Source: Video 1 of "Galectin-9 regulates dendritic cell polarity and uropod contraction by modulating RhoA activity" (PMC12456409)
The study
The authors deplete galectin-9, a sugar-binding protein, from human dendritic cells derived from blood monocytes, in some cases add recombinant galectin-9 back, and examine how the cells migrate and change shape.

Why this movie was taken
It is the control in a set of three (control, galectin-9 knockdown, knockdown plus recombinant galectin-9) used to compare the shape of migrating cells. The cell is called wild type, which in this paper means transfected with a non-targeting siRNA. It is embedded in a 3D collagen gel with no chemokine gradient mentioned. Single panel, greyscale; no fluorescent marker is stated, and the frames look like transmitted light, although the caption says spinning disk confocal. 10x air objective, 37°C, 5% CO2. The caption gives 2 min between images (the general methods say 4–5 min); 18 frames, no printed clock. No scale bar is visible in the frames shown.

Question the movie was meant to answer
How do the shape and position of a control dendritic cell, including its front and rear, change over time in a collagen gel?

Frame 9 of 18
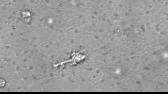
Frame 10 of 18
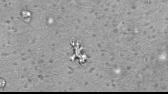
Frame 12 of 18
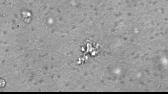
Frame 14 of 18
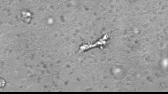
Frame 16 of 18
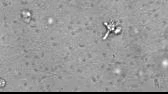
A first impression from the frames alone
The rear extends backward, then ends up outside the bend of its own stalk. Seen: between frames 12 and 13 the rear end lies farther back while the front advances, so the cell lengthens at both ends. In frame 13 the stalk is sharply kinked. One interval later the rear has reached about the level of the kink but lies outside it, and the cell is nearly straight. Inference: a tail simply reeled in along its own channel should pass through the kink. Either the rear moved sideways through another gap, or the backward knob was a second, competing protrusion that was fully withdrawn and the rear in frame 14 is new material that swelled at the kink. The second reading would make frame 13 a brief tug-of-war between two fronts. The earlier notes treat the knob as a lagging rear and do not explain its backward extension.

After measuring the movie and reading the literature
Bent cell tail straightens to the outside
One dendritic cell crawling through collagen briefly stretches at both ends with a bent tail, and by the next image its rear lies outside the bend, in space the same cell had covered one or two images earlier.

The claim cannot be settled here: telling a second front from a lagging tail needs actin or myosin markers, depth and faster frames, none of which this movie has. What follows is 1 event in 1 control cell.

The observation holds. From frame 12 to 13 the front advances about 9 pixels while the rear tip goes back only 1-2 pixels along the travel axis, and the cell lengthens from about 31 to 47 pixels. The tail bends by about 49 degrees. In frame 14 the rear lies about 6 pixels outside the bend and 4-5 pixels off the frame-13 cell. Static objects barely move and the frame order given overlaps best.

An earlier frame helps. In frame 11 the trailing side is forked, with arms meeting near the later bend. The frame-14 rear lies 87-100% inside the frame-11 outline but 9-13% inside frame 13. In the other 14 of 15 intervals almost no new pixels re-enter ground just vacated (0-10 pixels); at 13->14, 67-75 do, 0.55-0.58 of new pixels against about 0.2 expected. So the rear moved back onto the cell's own recent ground in projection, not clearly into a new gap.

A test went against a stronger reading. Turning the new rear piece about the bend, 5 of 12 or 2 of 13 placements clear of the frame-13 cell overlap the old footprint as well as the real one. The match therefore does not show that one arm's channel was re-used.

My best reading, about 50%, is a branched cell: the upper arm withdrew, the lower stretched, the lower withdrew to the branch point and material swelled on the other side. A single tail swinging sideways, perhaps with fibre recoil, is about 35%; the shift of the whole stalk favours it, while a taut tail should cut inside the bend. Projection is about 12%.

The full sequence appears in 0 of 2 other movies. The rescued cell extends backward once, but its re-entry is not clearly above chance; the knockdown cell keeps one long tail by eye. No galectin-9 link follows.

The paper does not report it: Fig. 5A by eye uses frames 12 and 15 and skips 13-14, and the other collagen migration figures plot tracks and speeds. Dendritic cells that enter several paths and withdraw all but one are known (PMC7265309). What is left as new is descriptive and small.

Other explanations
1. The same rear swung sideways as the tail straightened, perhaps with recoil of loaded fibres, about 35%. For: the whole stalk shifts 3-6 px outward, and the footprint match follows from any move near the kink. Against: a bent tail under tension should cut the inside of the bend, but the rear is outside; matched background patches shift 0.3 px or less, a weak test (correlation 0.35-0.42, specks may be fixed pattern, two patches nearest the tail unusable, no positive control).
2. Projection: rear followed its channel in 3D, about 12%. For: no z, 10x 0.3 NA. Against: rear looks sharp by eye in frames 13-15. Not testable here.
3. Artefact (drift, order, segmentation), about 3%. Against: checks.
The first reader's sideways move through a NEW gap (part of rival 1) is narrowed: the place had been covered by the cell 1-2 frames before, though not necessarily as the same gap or depth.

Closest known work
Nearest: PMC7265309 (Kopf 2020; passages opened). Dendritic cells put several protrusions into alternative paths, then retract all but one; local microtubule loss acts through Lfc and RhoA; arms can bend in zigzags; collagen gels included. Same: competing arms, full withdrawal of one. Differs: mouse, chemokine-guided, mainly pillars and channels, competition ahead of the cell. Left as new: one human DC whose rear ends up outside its own bend, on ground it held 1-2 frames earlier; as description only.
PMC10150694 (passages opened): neutrophil-like cells stretch between competing fronts until one retracts. Differs: imposed bifurcation.
PMC6414652 (passages opened): matrix stretch and recoil at rear release, the recoil rival. Differs: mesenchymal cells, synthetic fibres.
PMC4197085 (passages opened): rear F-actin oscillates in migrating leukocytes, so rear actin alone would not prove a front.

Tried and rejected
Drift, frame order and thresholds as artefacts. Re-use of a particular old channel: tested by rotation, not supported as specific. Above-chance re-entry in the rescued cell: not clear. Gel motion from background specks: no shift where patches matched, but no positive control, so not counted. Tip tracking in the knockdown cell: unusable. Pixel size: no reliable scale (Fig. 5A legend gives two bars). Searches for rearward protrusion or re-entry in leukocytes: no direct match.

